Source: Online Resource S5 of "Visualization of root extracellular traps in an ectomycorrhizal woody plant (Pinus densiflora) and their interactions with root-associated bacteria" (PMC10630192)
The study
The authors germinate Japanese red pine seeds aseptically and use microscopy to describe the material around the primary root tip: cells shed from the root cap (root-associated, cap-derived cells), their mucilage and extracellular DNA. They also test how this material interacts with bacteria isolated from pine roots.

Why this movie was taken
It appears to belong to a group of three movies (S3-S5) that look at the state of cap-derived cells after separation from the root cap. Separated cells were kept in sterile water at 25 °C and examined soon after separation and at intervals from 2 to 28 days; the age of this sample is not given in the file caption. The view is a single bright-field panel of part of one elongated cell, with no obvious stain or fluorescent marker; the paper describes an Olympus BX50 light microscope. Brightness and contrast may have been adjusted. No clock, scale bar or labels are visible in the first and last frames, and frame interval and playback speed are not stated.

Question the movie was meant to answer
Is there any movement inside a cap-derived cell after its separation from the root, and if so, where and of what kind?

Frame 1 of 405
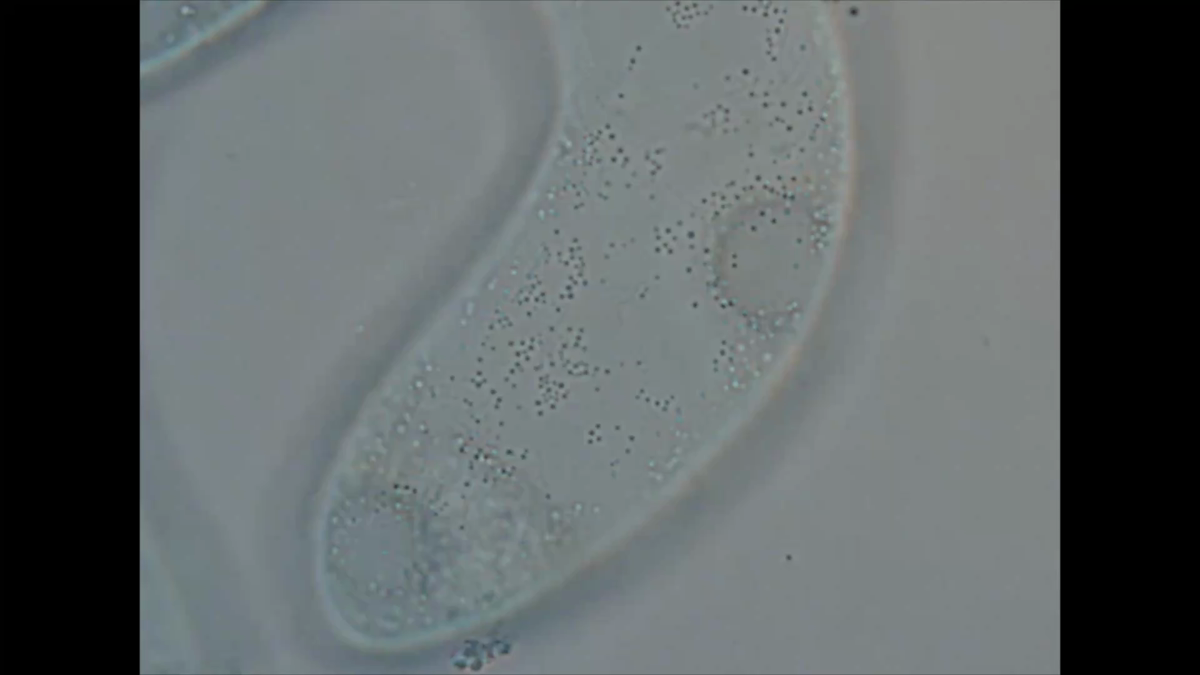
This elongated cell has detached from the cap of a pine root. Root caps continually shed their outer cells, which in many plants stay alive for a time and secrete mucilage and other defensive material into the rhizosphere. A mature cell of this kind is usually filled by a large vacuole, with the cytoplasm pressed into a thin layer under the wall and gathered around the nucleus. In living plant cells, myosins pull organelles along actin bundles using ATP, dragging the cytosol with them. Directed streaming would therefore show that the separated cell still has metabolism and a working cytoskeleton, whereas random jiggling could be only Brownian motion, which dead cells also allow.

The cell looks intact: its wall is smooth and the contents reach it all round, with no sign of a shrunken protoplast. Many small granules, probably lipid droplets, mitochondria or small plastids, lie scattered and in clusters over the broad clear region, likely in cytoplasm lining the vacuole; they look dark or bright partly according to focus. A rounded body against one side wall, ringed by granules, may be the nucleus. The blunt end holds denser, granular cytoplasm around another clear, rounded area, perhaps a small vacuole or an alternative candidate for the nucleus. Intact structure suggests viability, but only movement can test it.

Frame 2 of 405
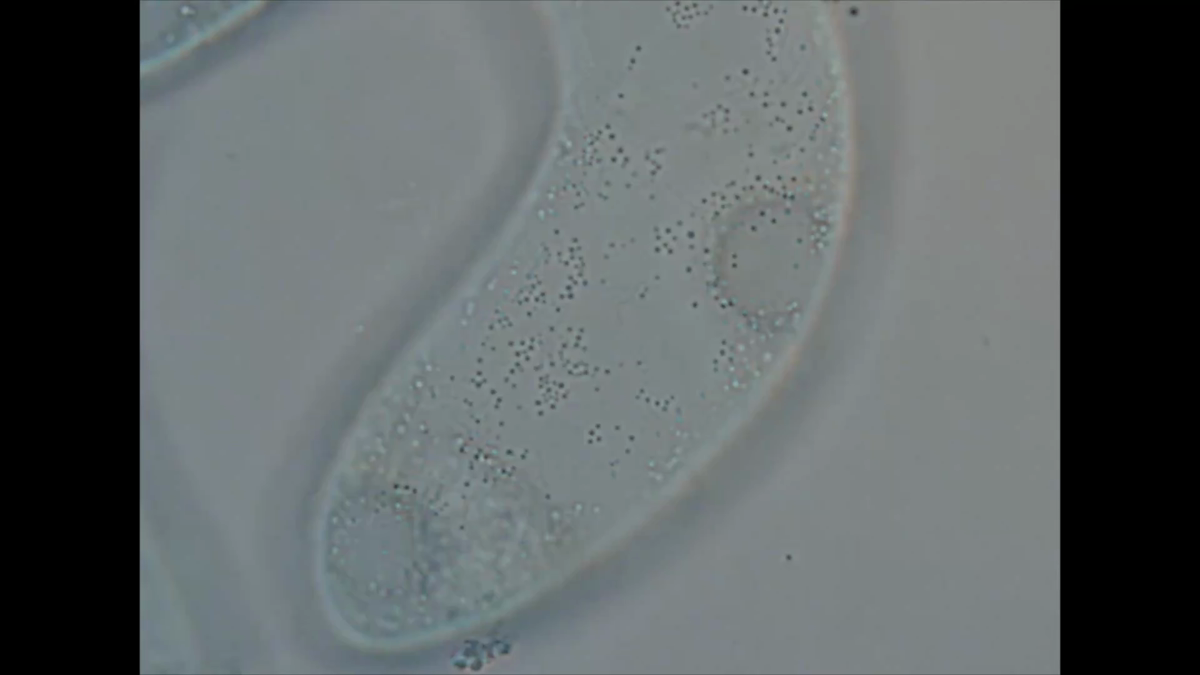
The cell's contents did not visibly move over this single step: the granules keep the same positions and groupings in the clear central region, around the possible nucleus and in the dense cytoplasm at the blunt end, and the wall outline is unchanged.

This does not show that the cell is dead or its cytoskeleton idle. The frame interval is unknown, but if it is a fraction of a second, organelles carried at the few micrometres per second typical of streaming in many plant cells would shift only slightly, and Brownian jiggling of small granules would be smaller still; video compression could also hide such shifts. The result argues only against very fast bulk flow or a sudden rupture of the vacuole or plasma membrane. Distinguishing myosin-driven transport from diffusion requires following the same granules over many frames, to see whether they travel along shared tracks or wander around fixed positions.

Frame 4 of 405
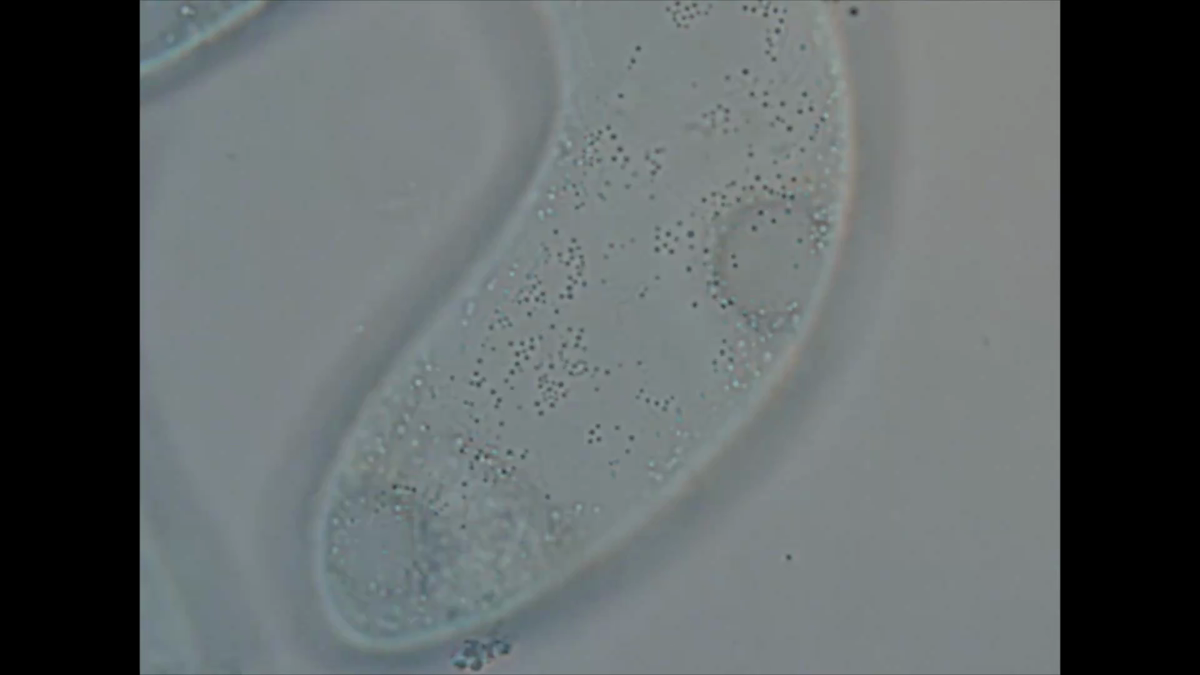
The separated cell shows no resolvable transport by this frame. Only one new image has been added, because frame 3 repeats frame 2, so very little time may have passed. Individual granules keep their places relative to their neighbours in the thin cytoplasm along the side wall, beside the possible nucleus and at the edge of the clear rounded area in the blunt end. The slight differences in the granular cytoplasm there are no larger than compression flicker, so they cannot be read as organelle movement.

The dark granules over the broad clear region also hold their spacing. That would fit organelles held in a thin cytoplasmic layer against the vacuole, where crowding and attachment to actin or the endoplasmic reticulum probably limit drift. Particles loose in the watery vacuole sap would be expected to jiggle more freely, but the time elapsed is unknown and may be too short to tell these apart. Slow streaming therefore remains possible, and the cell's viability is still untested.

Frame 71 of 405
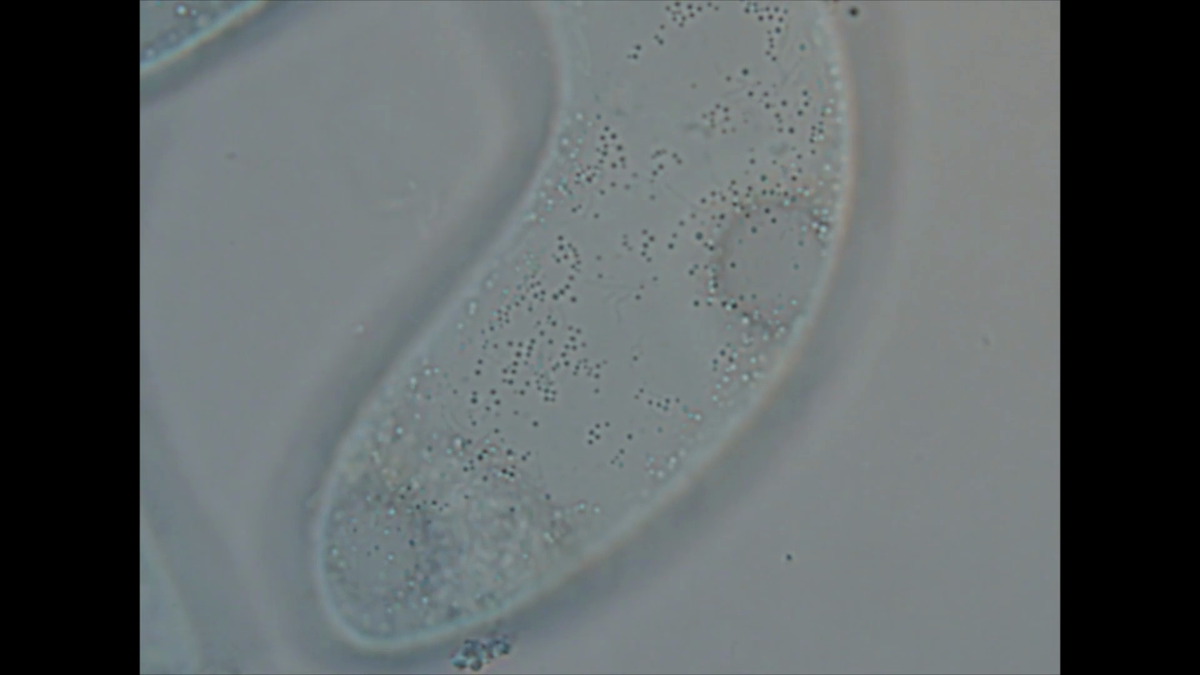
The separated cell is transporting some of its organelles along straight paths, the first movement to stand clear of flicker. Beyond the possible nucleus, away from the blunt end, several granules follow one another along the same slanting line and in the same direction, one of them covering about 0.4 of the possible nucleus's width. In the dense cytoplasm of the blunt end, another granule runs steadily away from the rounded area. In the band of granules near the concave side, some run toward the blunt end while close neighbours run the other way. Brownian motion would not keep granules on straight courses, and bulk flow would not send neighbours in opposite directions, so motors probably pull these organelles. In other plant cells, lipid bodies lose such directed travel and only wobble when actin is disrupted (PMC7073070).

Most granules move far less, the typical one shifting by about half its own width, so transport is selective. In the blunt end, dark and bright granules lie across the rounded area that was nearly empty, probably carried into the cytoplasm above or below it, though a small focus shift could reveal some of them. Between the middle of the cell and the possible nucleus, a compact cluster has loosened. The wall, the particles outside and a small group nearer the convex side stay in place, so the cell itself has not drifted.

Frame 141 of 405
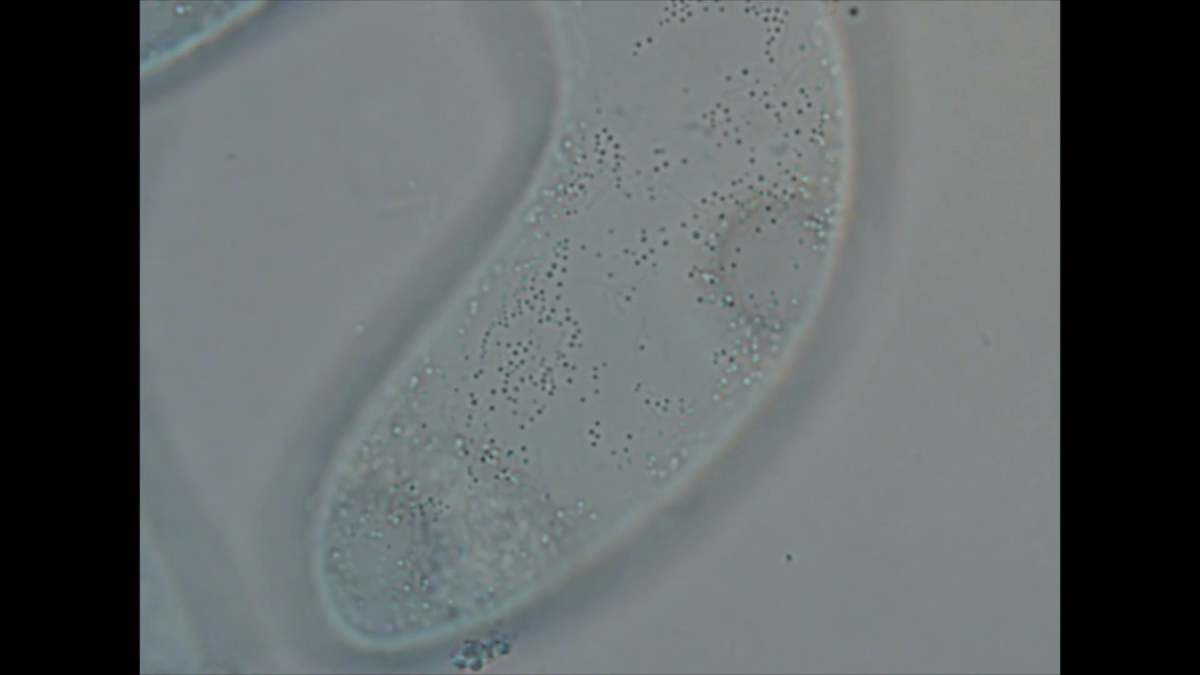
Organelles near the concave wall are now travelling toward the blunt end. The curved file there, where granules were loosely scattered before, lies on this route: one granule runs along it for more than 0.4 of the possible nucleus's width, and about four fifths of the granules closest to that wall shift the same way. Farther in, granules still run both ways along parallel lines. The file therefore probably marks an actin bundle or thin cytoplasmic strand in use, and neighbouring bundles of opposite polarity would explain the two-way traffic, as proposed for root hairs (PMC3953408). Plain diffusion would not give so consistent a direction.

In the blunt end, most of the dark granules that lay across the rounded area have gone from its centre, and a denser group sits along its border facing the middle of the cell. Granules arrived over this area and then largely left it, so they probably move in cytoplasm over or around the body, although slight refocusing could hide some. At the possible nucleus, one granule leaves the rim and crosses about a third of the body's width over its face. Small groups near the convex side barely changed and the possible nucleus stays in place, so there is directed local traffic but no circulation around the whole cell.

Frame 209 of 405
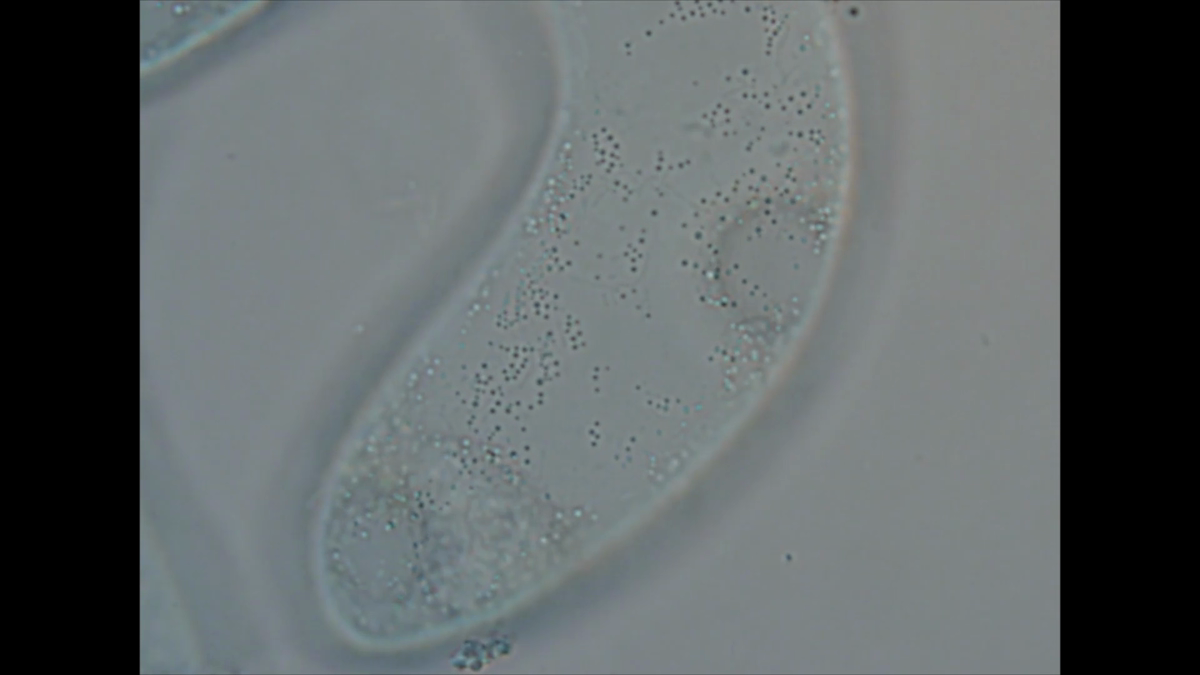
Transport near the concave wall continues toward the blunt end even though the granules' arrangement has changed. The curved file has broken up and its neighbours have regrouped, leaving a wider gap, but further granules move along the same margin in the same direction. The alignment was temporary while the route persists, as expected if organelles load onto and leave an actin-supported strand at different times. In mid-cell, two granules travel side by side away from the blunt end, one of them close to a faint thread that is probably a thin cytoplasmic strand.

At the blunt end, the rounded area has cleared further, and dark granules line its border facing the middle of the cell in a narrow file. Faint granules have moved from the direction of the concave-side band toward that border, so the file may be supplied from there. The body is probably a vacuole or nucleus that confines organelles to the thin cytoplasm around it. The small groups near the convex side hold almost the same pattern, and the possible nucleus stays anchored. Directed traffic beside nearly stationary organelles suggests a structured cytoplasm in a living cell.

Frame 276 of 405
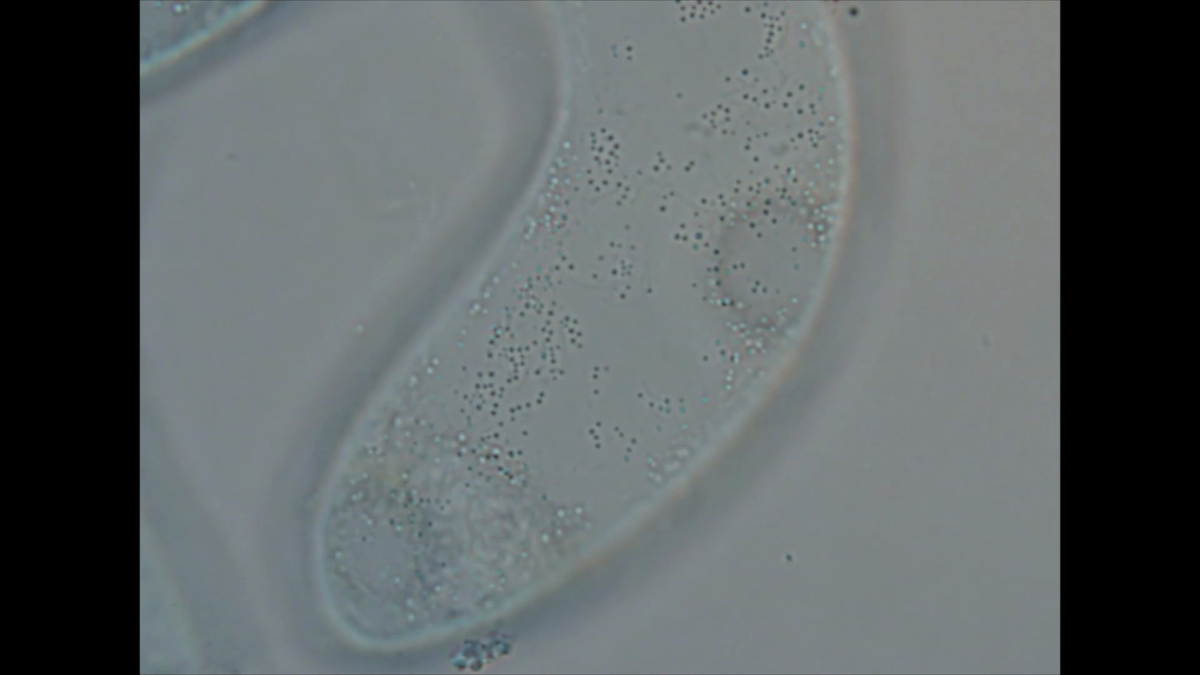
The cell is still carrying organelles along the concave margin toward the blunt end, and this net movement is now stronger than before. Several granules leave the upper part of the concave-side band one after another and take nearly the same slanting path toward the dense cytoplasm. Their common direction on a reused path favours motor-driven transport along actin over confined diffusion. Other traffic has its own directions: beside the possible nucleus, granules move away from its rim along near-parallel paths, and on the convex side one granule runs past a group that hardly moves.

At the blunt end, the narrow file along the border of the rounded area has broken up. Fewer dark granules remain along its length, and more sit where that border turns toward the concave side, the corner that faint granules from the concave-side band are approaching. The rounded area itself stays nearly empty, so the body still seems to exclude granules or confine them to its rim. The small convex-side clusters remain recognisable and the possible nucleus has not left the side wall. Organelles are therefore probably tethered to differing degrees, with only some engaged on tracks at any moment, and the continued compartment boundaries argue against internal collapse.

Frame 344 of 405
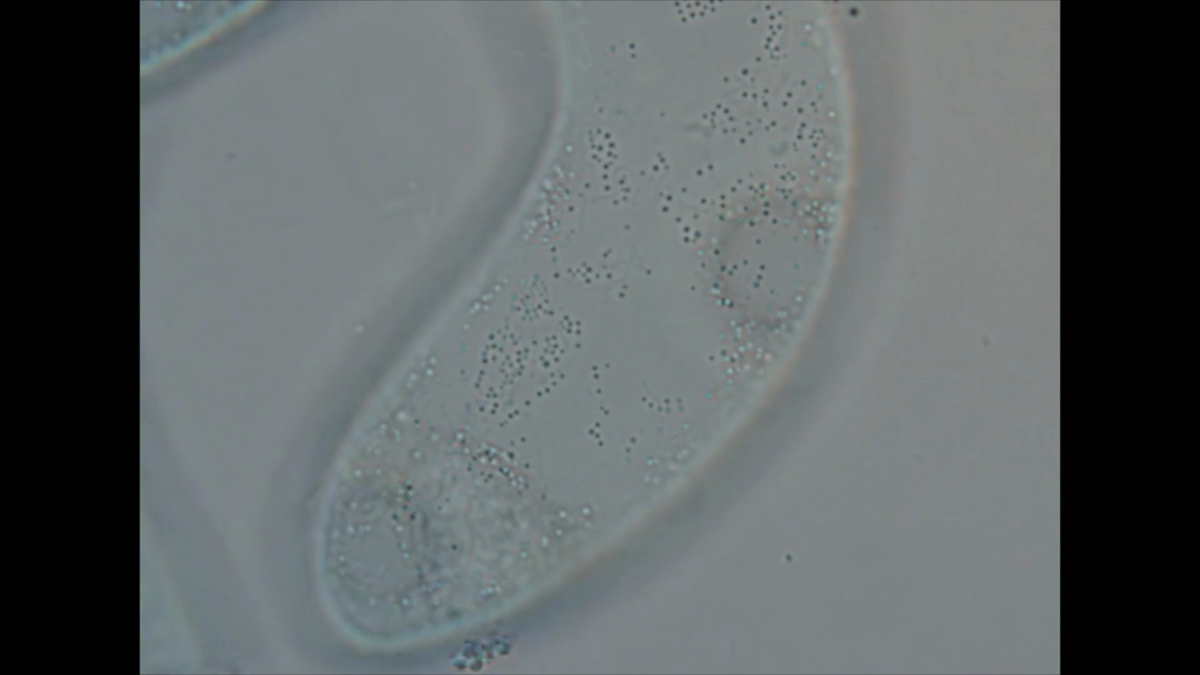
The separated cell is gathering organelles on the concave side by delivering them along shared paths. Several granules cross from mid-cell toward the concave side on nearly the same line, close to a faint thread, while others come down the concave wall from the part of the cell farther from the blunt end. This delivery helps explain why granules there have drawn into a more compact patch. Granules closest to the wall continue past it toward the blunt end, leaving a clearer gap before the dense cytoplasm. Diffusion would not bring successive granules in along the same lines, so transport on actin-supported strands is the likelier cause.

At the blunt end, the dark granules gathered where the border of the rounded area turns toward the concave side have thinned out, and several now form a short file running down its border facing the middle of the cell. A file has therefore formed again where an earlier one broke up, and faint granules have again moved from the concave-side band toward that rim. This suggests a lasting route, although the narrow cytoplasm between the body and the denser contents could also line granules up. The small convex-side groups and the possible nucleus remain largely in place, with no circulation around the whole cell.

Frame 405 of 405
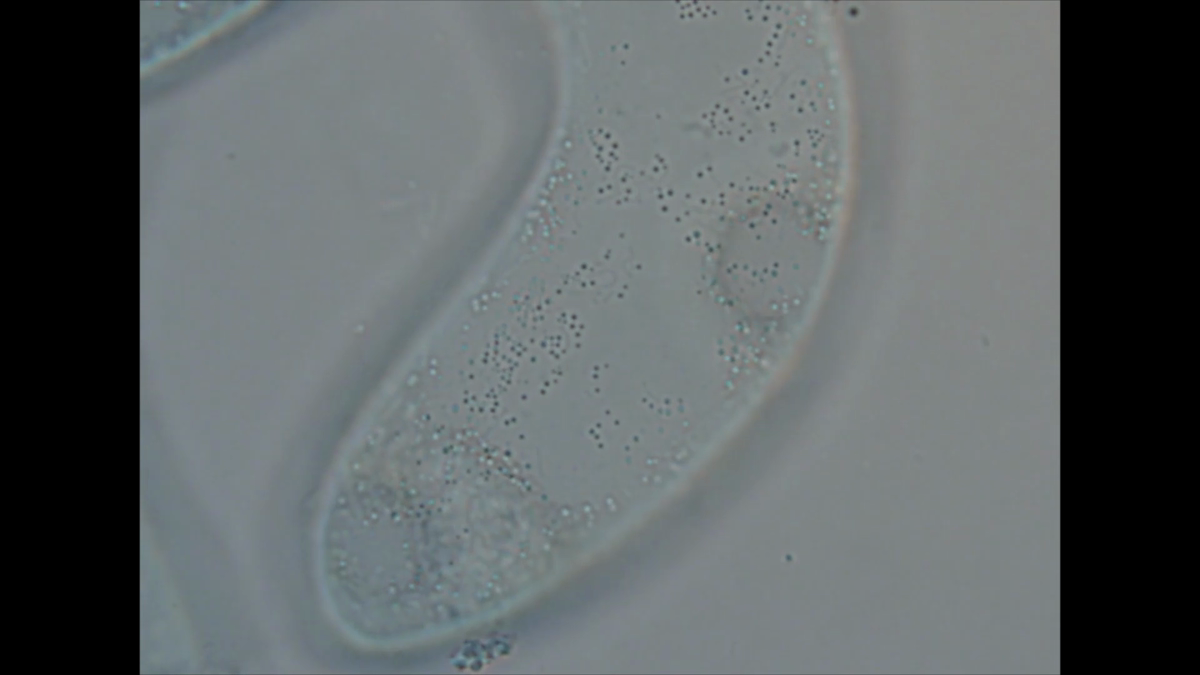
The separated cell is still transporting organelles at the end of the movie, again along the concave margin toward the blunt end. A granule leaves the compact concave-side patch and runs more than 0.4 of the possible nucleus's width to the edge of the dense cytoplasm, with others following part of the way. This traffic accounts at least partly for the loosening of the patch into a longer band reaching toward that cytoplasm. The paths are reused while the groups on them form and disperse, as expected of organelles that pause, leave and rejoin cytoskeletal tracks.

At the blunt end, the short file along the inner border of the rounded area has dispersed. Granules gather mainly where that border turns toward the concave side, much as they did before the file formed, and the body's centre is nearly clear. This recurrence fits a holding site where the route from the concave side meets the rim. A small row of granules now lies over the possible nucleus, more than overlay it at the start. The small convex-side groups and the possible nucleus itself remain in place. The movie therefore shows directed, selective organelle transport inside an intact cell, without whole-cell circulation. Actin–myosin transport is the best explanation, and since it needs ATP the cell was probably alive, although neither actin nor viability was tested here.

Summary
This cell, shed from a pine root cap, appears to hold its small organelles in a thin cytoplasmic layer around a large vacuole, with denser cytoplasm at its blunt end. No transport is resolvable between frames 1 and 4. By frame 71 some granules have made straight runs while most moved little. From then to frame 405, granules close to the concave wall move mainly toward the blunt end along reused paths, and granules farther in run both ways. A curved file on that route at frame 141 has gone by 209, but travel along it continues. Other granules cross from mid-cell to the concave side near a faint thread between about frames 280 and 340. Files along the inner border of the blunt-end rounded area appear at 209 and 344 and break up by 276 and 405; faint granules approach that border from the concave-side band. A convex-side group and the possible nucleus hold their places throughout. The cell outline and outside particles stay fixed, so organelles moved inside an intact cell, probably by actin–myosin transport.

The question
Yes, there is movement inside this separated cell, and the movie shows that clearly. Small organelles move along the concave margin, in mid-cell, around and over the possible nucleus, around the blunt-end rounded area and beyond the nucleus. Two kinds are mixed: most granules hold position or wander slightly, while a minority run straight, up to about 0.4 of the possible nucleus's width in 30 to 40 frames. Neighbours run in opposite directions and successive granules reuse the same path, which neither Brownian motion nor a drift of the whole cell would give. No circulation around the whole cell appears. The kymograph shows no long runs because its single line lies across the direction of travel. In other plant cells, disrupting actin stops directed lipid-body travel and leaves only wobbling (PMC7073070, PMC10346980), so the cell was probably alive. Frame interval, scale and sample age are not given, so speeds in real units and how long the cell had survived remain unknown, and no dead cell or actin inhibitor was shown.

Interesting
Granules near the concave wall travel mostly one way, toward the blunt end, with no matching return beside that wall. The bias is clear from frame 71 on. Return traffic may run in the inner band, where both directions occur, or out of focus. Labelling actin and tracking through the depth of the cell, with and without latrunculin B, would show the bundles' polarity and whether the flow closes into a loop.

Granules increase over the possible nucleus: only a few overlie it at frame 1, but a small row crosses it by frame 405, and one granule moves from its rim onto its face between about frames 88 and 118. Organelles may be moving into the perinuclear cytoplasm. I am moderately sure of the increase, since focus could contribute, and unsure of its meaning. A DNA stain with focal stacks would test it.

A small convex-side group keeps nearly the same pattern throughout while a granule runs past close by. This contrast is clear. It may reflect tethering to the endoplasmic reticulum or plasma membrane, or simply a lack of motors engaged on actin. Labelling these together would separate the possibilities.

The blunt end keeps dense cytoplasm around a second rounded body, and the concave-side route leads toward it. The asymmetry is clear, its purpose unknown: it could be a retained secretory region, or simply where cytoplasm collected as the vacuole grew. Nuclear, vacuolar and Golgi markers would identify the parts, and comparing many cells would show whether the polarity is usual.

